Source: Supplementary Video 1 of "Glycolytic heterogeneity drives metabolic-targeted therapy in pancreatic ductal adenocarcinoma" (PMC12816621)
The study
The authors compare glycolytic activity between pancreatic tumours and between cell lines, and test what blocking lactate dehydrogenase A (LDHA) with oxamate does to the cells.

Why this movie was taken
It is the untreated control of a live-cell motility assay; a companion movie shows cells given 5 mM oxamate. MIAPaCa-2 human pancreatic cancer cells were seeded sparsely in glass-bottom 96-well plates and filmed in time-lapse brightfield, without a stated fluorescent marker. Left panel: brightfield images with coloured tracks overlaid. Right panel: the same tracks alone on black. Tracks were made by hand with the Manual Tracking plugin in FIJI; the colours appear to tell tracked cells apart and do not report a molecule. Images were flat-field corrected and smoothed. The left background is grey in the first frame and largely black in the last; the paper does not explain this. The printed clock runs from 3.0 h to 24.2 h, about 10 min per frame if evenly spaced. Scale bar 100 µm.

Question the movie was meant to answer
How, and how far, do individual untreated cells move over about a day?

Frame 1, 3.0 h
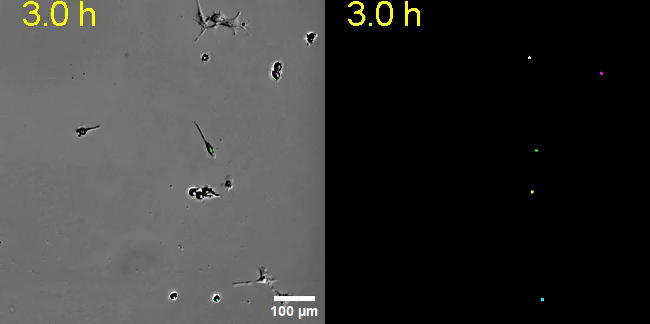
MIAPaCa-2 cells are human pancreatic carcinoma cells that, in other work, come in more than one form (two size classes in PMC4756684) and behave as mesenchymal cells that spread individually rather than in sheets (PMC10690954). E-cadherin reports differ: absent from cell membranes in PMC10690954, present in PMC4756684. A cell like this typically crawls by polymerising actin at its front, gripping the substrate through integrin adhesions and pulling its rear up with actomyosin. That cycle consumes ATP; in prostate and breast cancer cells, glycolysis is its main supply (PMC4381583), and LDHA sustains glycolysis by turning pyruvate into lactate and regenerating NAD+. No inhibitor is present here, so LDHA is presumably working and this movement is the baseline against which oxamate will be judged. Sparse seeding leaves open substrate around the cells, so each path should mostly reflect a cell's own motility.

At 3.0 h the population is already mixed in shape. Several cells are compact and phase-bright at the rim, so they are rounded and probably little spread. One tracked cell is polarised, nearly 100 µm long, with a thin process behind or ahead of its body; a single frame cannot say which. Others carry branched protrusions, and some sit in pairs or small clusters, either from recent division or from incomplete separation at seeding. The five tracks are still single points, so the frame shows readiness to move but no migration yet.

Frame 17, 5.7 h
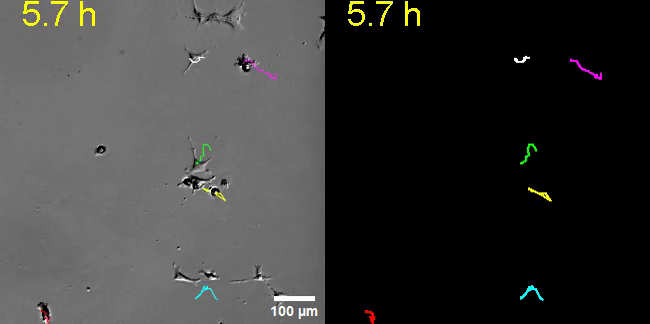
The cells are now crawling, and they do it by switching repeatedly between spread and contracted states. The two rounded cells near the lower edge, and the small one near the top, flatten and put out processes within about 1 to 2 h, probably as actin-driven protrusions gain integrin adhesions. Spreading is reversible, however. The untracked cell at the left loses its tail and rounds by 3.5 h, respreads by about 5 h, then rounds again without visibly dividing, which suggests actomyosin contraction outpacing weak adhesion.

Paths differ just as much. The upper-right pair travels together: one partner spreads first while the other sits rounded against it, both are flat by about 5.0 h, and one is round again by 5.5 h. The tracked partner covers roughly 80 µm, about 30 µm/h, mostly in one direction, so contact does not stop migration here. The small top cell shifts only about 35 µm. One cell pulls away from the central cluster, mainly after 4.3 h, then doubles back and rounds. The long polarised cell first moves toward its process, then reverses toward the cluster, leaving that process behind it. Polarity is therefore short-lived in several cells. A sixth cell pushes into view at the lower edge from about 4 h.

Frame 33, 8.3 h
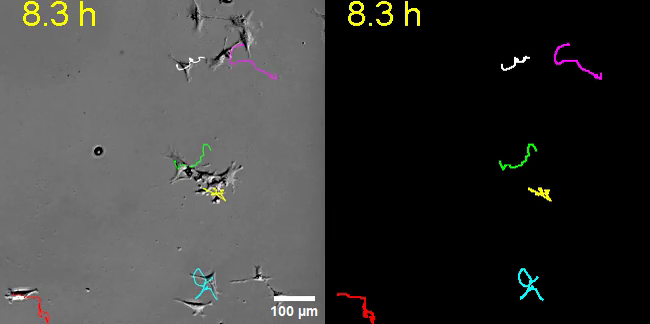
The population's motility is now splitting by how long each cell keeps one front. The cell near the lower-left edge travels farthest: it shuffles until about 6.5 h, then flattens, turns roughly 90° and moves some 60 to 80 µm by 8.3 h, elongating, shortening and elongating again. That inchworm-like sequence fits protrusion and grip alternating with actomyosin rear retraction.

The lower-centre cell moves as actively but gains little: it meets its neighbour at about 6.2 h and traces a loop about 40 µm across before the two part. The upper-right pair comes apart. One partner stays round against the spread one until about 6.7 h, both are spread by about 7.2 h, and by 8.3 h they stretch in opposite directions, still joined by a narrow bridge. The tracked one has turned back to touch a member of the top pair, which has stretched apart leaving a thin strand. Contact probably redirects cells here, though chance turning could too.

The cell beside the central cluster only jitters, perhaps held by its neighbours. The branched form at the lower right keeps its outline while the crawling cells reshape within an hour, so it is either a very stable cell or not a living one. The isolated left cell spreads and rounds again, still undivided.

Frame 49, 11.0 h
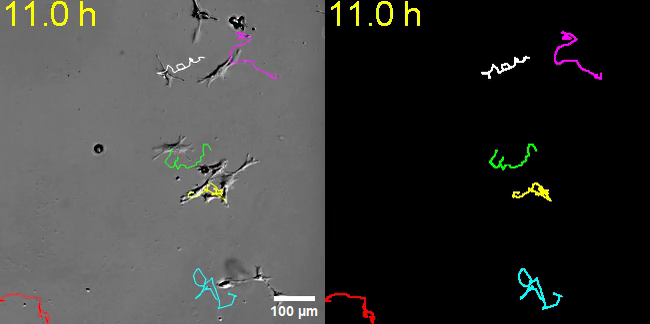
The cells keep alternating between dwelling and directed travel, and some that looked stalled now move. The tracked cell beside the central cluster jitters until about 9.7 h, then shifts roughly 30 µm in half an hour and elongates along the cluster's lower edge. That weakens my suggestion that its neighbours held it; perhaps it lacked a stable front. The long polarised cell, now at the cluster's edge, spreads on open substrate. A compact neighbour lying against it keeps a thin strand to the cluster at 9.2 h and draws back along that strand by 9.8 h, which frees the spread cell. Contraction of the neighbour probably overcame a weak cell–cell contact.

The small top cell makes a tiny loop, then creeps about 45 µm in one general direction while keeping its processes. The upper-right cell rounds by about 8.8 h near its contact and barely advances afterwards; its former partner stays linked to it by a thin strand until about 9.7 h, then spreads near the small top cell. The lower-centre cell moves away from its old loop, contracts by 10.2 h, and probably respreads by 11.0 h against a process of the lower-right branched form.

The fast lower-left cell crawls out of view, so its track underestimates its range. The isolated left cell stays rounded and undivided.

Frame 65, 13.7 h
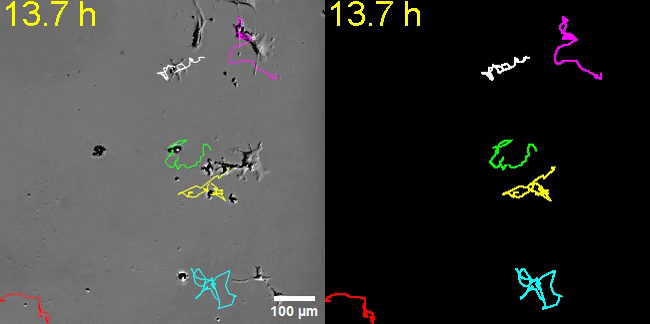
The dominant behaviour is now reversal: cells move fast but largely retrace ground. The cluster-side cell is stretched until about 11.7 h between an outer end and a long inner process. It then rounds at the outer end and is drawn about 75 µm back along that process by 12.4 h, near 150 µm/h and far faster than it crawled. Letting go of outer adhesions under tension probably starts this, but elastic recoil usually ends within seconds to minutes, so half an hour points to continued actomyosin shortening or active movement. It then works more slowly deeper into the cluster.

The lower-centre cell stretches along the branched form's process at 12.4–12.9 h, slides off and rounds by 13.7 h, nearly 90 µm back; the process stays put, perhaps having served as a guide. The cell that left the cluster thins to a spindle at 12.4 h, then rounds by 12.9 h, from contraction or early mitosis; no division is visible.

The upper-right cell respreads as its former partner returns and meets it by about 12.5 h, so a pair that parted can rejoin. The small top cell barely advances. The isolated left cell's smooth outline turns ragged by about 13.3 h, suggesting renewed blebbing or protrusion.

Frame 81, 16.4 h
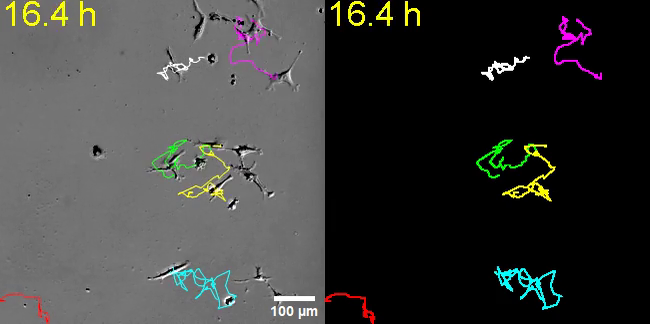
The cells are re-establishing fronts after contracting, but a long axis does not ensure travel. The cell that left the cluster stays compact while shifting until about 14.8 h, then respreads by 15.0 h and elongates without a clear division, so its rounding was more likely contraction than mitosis. The lower-centre cell flattens briefly by 14.0 h, rounds again, then stretches to about 100 µm by 15.9 h, yet its track only shuffles locally. Its two ends may be pulling against each other, with neither releasing.

The cluster-side cell crosses the cluster quickly, lingers from about 15.0 to 15.5 h, then runs roughly 50 µm back along the upper edge as a thin spindle. The cluster loosens around it, consistent with weak cell–cell adhesion.

The upper-right cell's former partner stretches away on a thin process and separates again, moving roughly 80 µm. Near the top, a cell pressed against the lower end of a long spindle breaks away at about 15.8 h and rounds by 16.4 h, from contraction or possibly mitotic entry. The small top cell stays local, and the isolated left cell's ragged outline led to no lasting spread.

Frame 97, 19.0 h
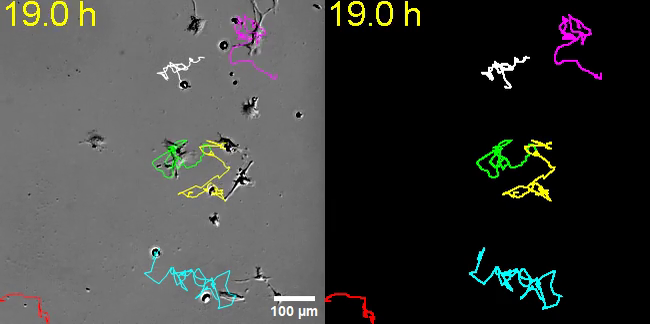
The cells are resolving the pulls between their ends by releasing one of them, then rounding. The lower-centre cell, stalled as a long spindle at 16.4 h, supports that idea: it shortens by 17.2 h, re-elongates at a new angle by 17.7 h, then draws up to its upper end and is first round at 18.0 h. Its path covers roughly 150 µm, its net shift about 65 µm. On the cluster's open side, two untracked cells stretch outward until 17.2 h, round up at about 17.4 h, and are drawn some 50 to 70 µm back along their thin inner processes by 17.7 h, probably by actomyosin once their outer adhesions let go. The upper-right cell's former partner likewise collapses from a spindle into a ragged body after 18.5 h.

The tracked cluster cells and the upper-right cell mostly retrace ground. The small top cell creeps about 40 µm as a spindle, then rounds within one frame by 19.0 h. Such a smooth, sudden rounding could be contraction or mitotic entry; no division is visible yet. The untracked round cell near the upper-right cell has meanwhile stayed round since 16.4 h.

The isolated left cell respreads from about 17.7 h, so its long rounding was neither death nor permanent detachment.

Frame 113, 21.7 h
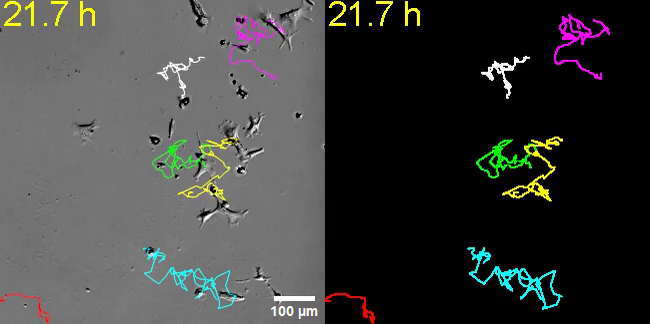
Three cells probably divide within about an hour, the first convincing cases in this movie. The small top cell, round since 19.0 h, elongates by 19.7 h and is two equal round bodies by 19.9 h. The untracked cell near the upper-right cell, round since 16.4 h, becomes peanut-shaped at 20.0 h and double by 20.2 h. The upper-right cell's former partner is round from about 19.4 h and double by 20.4 h; its daughters pull apart on a thread at 21.2–21.4 h, probably a stretched intercellular bridge. Rounding, elongation and splitting into equal halves fit mitosis and cytokinesis, though no DNA marker confirms it. Some pauses in crawling are therefore cell-cycle pauses, and the small top track, which creeps some 30 µm, now follows a daughter or a joined pair.

Other rounded cells do not divide. The lower-centre cell and a round cell near the lower edge stay compact, but their bright rims fade from about 20.5 h. Slight flattening or lost refractility in a dying cell would both fit.

The cluster keeps loosening: one tracked cell zigzags toward its open side, the other shuttles along the upper edge, and below them two untracked cells spread broadly in contact. The isolated left cell stays spread and drifts about 20 µm, so its adhesions now hold longer.

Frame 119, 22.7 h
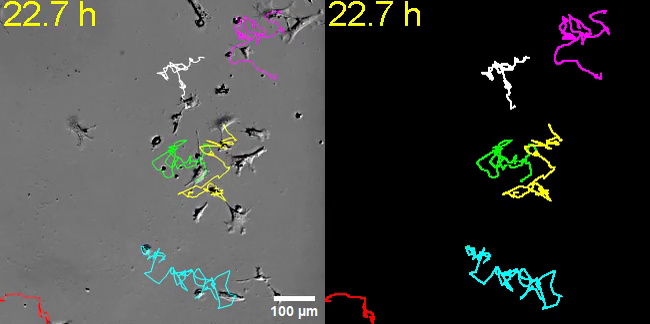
The newly formed daughters disperse while contacts between cells form and break. Of the former partner's two daughters, one spreads a tripod of processes onto the cluster's open side, and the other, still ragged, moves about 50 µm toward the small top cell. Both have thus regained adhesion and motility within about 2 h.

The small top cell respreads, putting out several processes by about 22.0–22.2 h and advancing roughly 25 µm. A spindle below it shortens to a small round body at 21.9 h, and by 22.2 h two untracked bodies lie there, linked to it by a thin strand. One of them may be its sister, which would make the strand an intercellular bridge; a weak junction or a retraction fibre fits as well, because the cells cannot be told apart where they touch.

The two broad cells below the cluster part between 22.0 and 22.2 h: one shortens into a compact spindle while the other keeps a fan, as expected if tension broke their contact. Within the cluster, one tracked cell moves about 40 µm toward its lower side. The other's track moves outward onto a broad, fan-shaped cell, suggesting a wide lamella has replaced its spindle form.

The lower-centre cell stays compact with almost no net travel. The isolated left cell remains spread, supporting longer-lasting adhesion.

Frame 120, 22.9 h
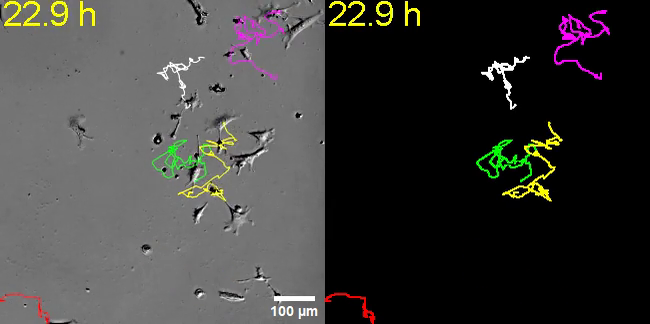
The lower-centre cell has not left the field. Its track vanishes in this single step, but the cell is still there at the track's last position, compact, smooth-edged and round, at roughly 20 to 25 µm across. The loss is therefore an end to the manual annotation, with no visible change in the cell. Whether the cell is healthy cannot be read from its shape: lasting compactness with a faded rim and little movement fits strong contraction with weak attachment, a stalled mitosis or a dying cell, and no viability marker separates these.

Elsewhere, about 10 min allows only small changes. The fan-shaped cell at the cluster's upper edge seems to broaden its lamella while its track advances just a few µm, as if protrusion is running ahead of body movement. The isolated left cell draws in its side processes and narrows to a fan with a thin tail, perhaps settling on one front, though it has barely moved. The small top cell and the spindle on its strand remain connected, with a compact third body lying beside the strand, so that contact has not yet broken.

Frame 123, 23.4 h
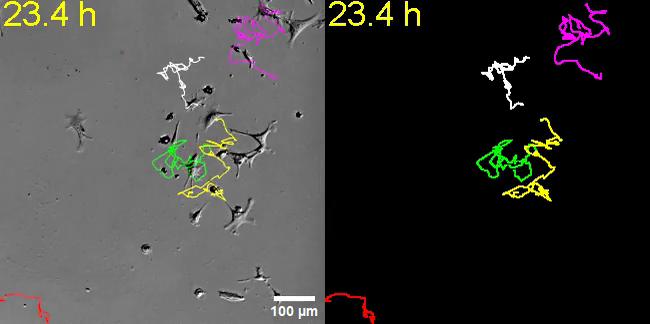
The strand between the small top cell and the spindle below it now breaks, so this link was temporary. The spindle stays stretched toward the top cell until 23.2 h, and by 23.4 h its upper end has drawn back about 30 µm, probably by elastic recoil and actomyosin pull once the attachment failed. The top cell has meanwhile moved about 20 µm sideways, which may have added tension. The break does not tell a weak junction from a late intercellular bridge.

Contacts also re-form. On the cluster's open side, one daughter of the former partner meets a broad cell by 23.0 h, and the two stay joined in a C-shape while their long arms remain extended. A smaller cell loses its thin link to the fan-shaped tracked cell and ends against the lower arm. The fan-shaped cell turns and shifts its lamella, so its front is reorienting, while the other tracked cluster cell curls back some 30 µm toward earlier ground.

The other daughter, close to the top cell, rounds by 23.4 h. It is only about 3 h past its own division, so contraction is far more likely than another mitosis.

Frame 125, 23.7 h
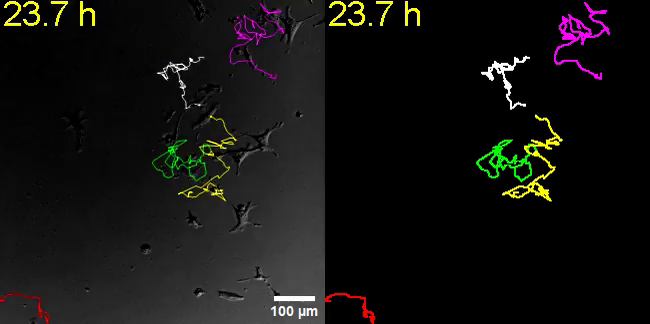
The cells around the small top cell are re-elongating, so the rounding there was reversible. The daughter cell that had rounded beside it stretches out by 23.5 h and is still elongated at 23.7 h, with no division visible, as expected for contraction in a cell that divided about 3 h earlier. The spindle whose strand broke pushes its upper end forward again by some 10 to 15 µm, probably by new actin protrusion after recoil.

The fan-shaped cell narrows its lamella into an oblong body and moves about 15 µm toward the top cell, consistent with its reorientation giving rise to a front. On the cluster's open side, the C-shape seems to close as its upper arm draws in, while a small cell below the cluster loses its thin process and compacts, both probably actomyosin-driven.

The lower-centre cell stays round, and the isolated left cell stays spread with a more lobed front. The abrupt darkening is an imaging change that hides fine processes, not cell death.

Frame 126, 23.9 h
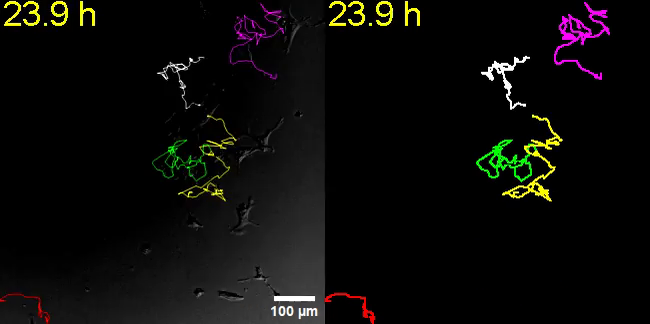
The cells still adjust their protrusions more than their positions in this step. The untracked star-shaped cell below the cluster shows it best: it draws its upper side processes together, while its lower edge rounds out into a small curved flap, probably a new actin-driven lamella as actomyosin pulls older processes in. Its body barely shifts, so this is reshaping rather than travel.

On the cluster's open side, the broad joined cells shorten a side process by about 20 µm into a blunt end, yet keep their longest outward arm extended, perhaps slightly longer. My suggestion that the C-shape was closing by contraction is therefore weak: part of that cell pair is still reaching outward. The fan-shaped tracked cell advances only about 7 µm, but in the same general direction, so its new front may be persisting.

The lower-centre cell stays round and undivided. The image is now too dark to judge the isolated left cell or the thin processes around the top cell, so their absence says nothing about detachment or death.

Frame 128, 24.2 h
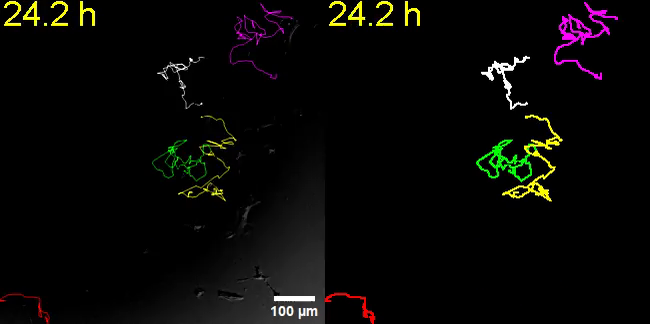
The cells end the movie still motile, some with a front that has lasted several frames. The fan-shaped tracked cell advances about 15 µm more, continuing its recent turn. The upper-right cell moves roughly 20 to 25 µm, mainly by 24.0 h, while the small top cell shifts only a few µm.

The star-shaped cell below the cluster seems to lose its side process and narrow to a slanted spindle, and its lower flap thins to a short tail by 24.0 h. Retraction by actomyosin could do this, but most shaded parts of the cells have now gone black and mainly bright edges remain, so neither the narrowing nor the loss of the flap is certain. The lower-right branched form keeps the outline it had at the start. Every cell known to be alive here has reshaped many times, so it may be a dead or fixed remnant rather than an anchored cell.

Over the day, the four tracks that stay in view end roughly 85 to 180 µm from their starts, within areas about 120 to 210 µm across, after much longer, folded paths. These untreated cells are therefore active but weakly persistent; the role of LDHA needs the oxamate comparison.

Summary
Untreated MIAPaCa-2 cells crawl by repeatedly spreading, pulling and letting go. In other work, actin protrusion, integrin grip and actomyosin contraction drive this cycle; the movie shows only its shapes. Compact and polarised cells at 3.0 h were crawling by 5.7 h. The upper-right pair travelled together, parted by about 8.5 h and met again near 12.5 h; one fast cell left the field by 11.0 h. From about 12 h, stretched cells released one end, rounded and were drawn back, and many respread. The central cluster loosened from about 16 h, and contacts formed and broke, including a strand that parted by 23.4 h, which fits weak cell–cell adhesion. Three cells probably divided between 19.5 and 20.4 h: the small top cell, an untracked round cell near the upper right, and the upper-right cell's former partner, whose daughters were crawling again within about 2 h. Other rounded cells respread or stayed round without dividing. By 24.2 h a former cluster cell had kept an advancing front for several frames. The background darkened from 23.7 h, as it does in the companion movie, so late loss of cell detail does not mean detachment or death.

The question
The cells move in irregular bursts, with pauses, loops and reversals, and some pauses are divisions. Some travelled about 30 µm/h, and one was drawn back at near 150 µm/h for half an hour. Comparing 3.0 h with the last frames, the cluster-side, upper-right and small top cells ended roughly 180, 140 and 115 µm from their starts, and the long polarised cell less than about 100 µm. The lower-centre cell reached about 220 µm by 22.7 h, a slow net drift beneath its loops, most of it before it rounded at 18.0 h. The movie answers partly: 11.0, 21.7 and 24.2 h show the paths well, but six hand-drawn tracks, two incomplete, one passing through a division and some through touching cells, cannot represent the population. LDHA's role is untested here.

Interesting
First, the isolated left cell was smooth and round from about 8 to 13 h, ragged until 17.7 h, then spread through at least 23.7 h while barely travelling. It may switch between contractile and adhesive states. I am confident of the shapes, not the cause; imaging myosin and paxillin, with ROCK inhibition, would test this.

Second, cells were drawn back by 50 to 75 µm at about 12 and 17.5 h, over 20 to 30 min. That is slow for elastic recoil, so sustained contraction along a remaining anchor is likelier. Confidence is moderate, because frames are about 10 min apart. Traction-force microscopy at one-minute intervals, with or without blebbistatin, could separate the two.

Third, three divisions fell within about an hour, after rounding for about 1 h in two cells and over 3 h in one. Chance or partial synchrony from seeding could explain the timing, and the long rounding may be weak attachment before a normal mitosis or a delayed one. The doublets are clear, the cause is not; a chromatin and cell-cycle reporter would test it. By contrast, the lower-right branched form stayed unchanged all day and may not be alive, so its apparent guidance of a cell at 12.4–12.9 h could be contact with a fixed fibre.

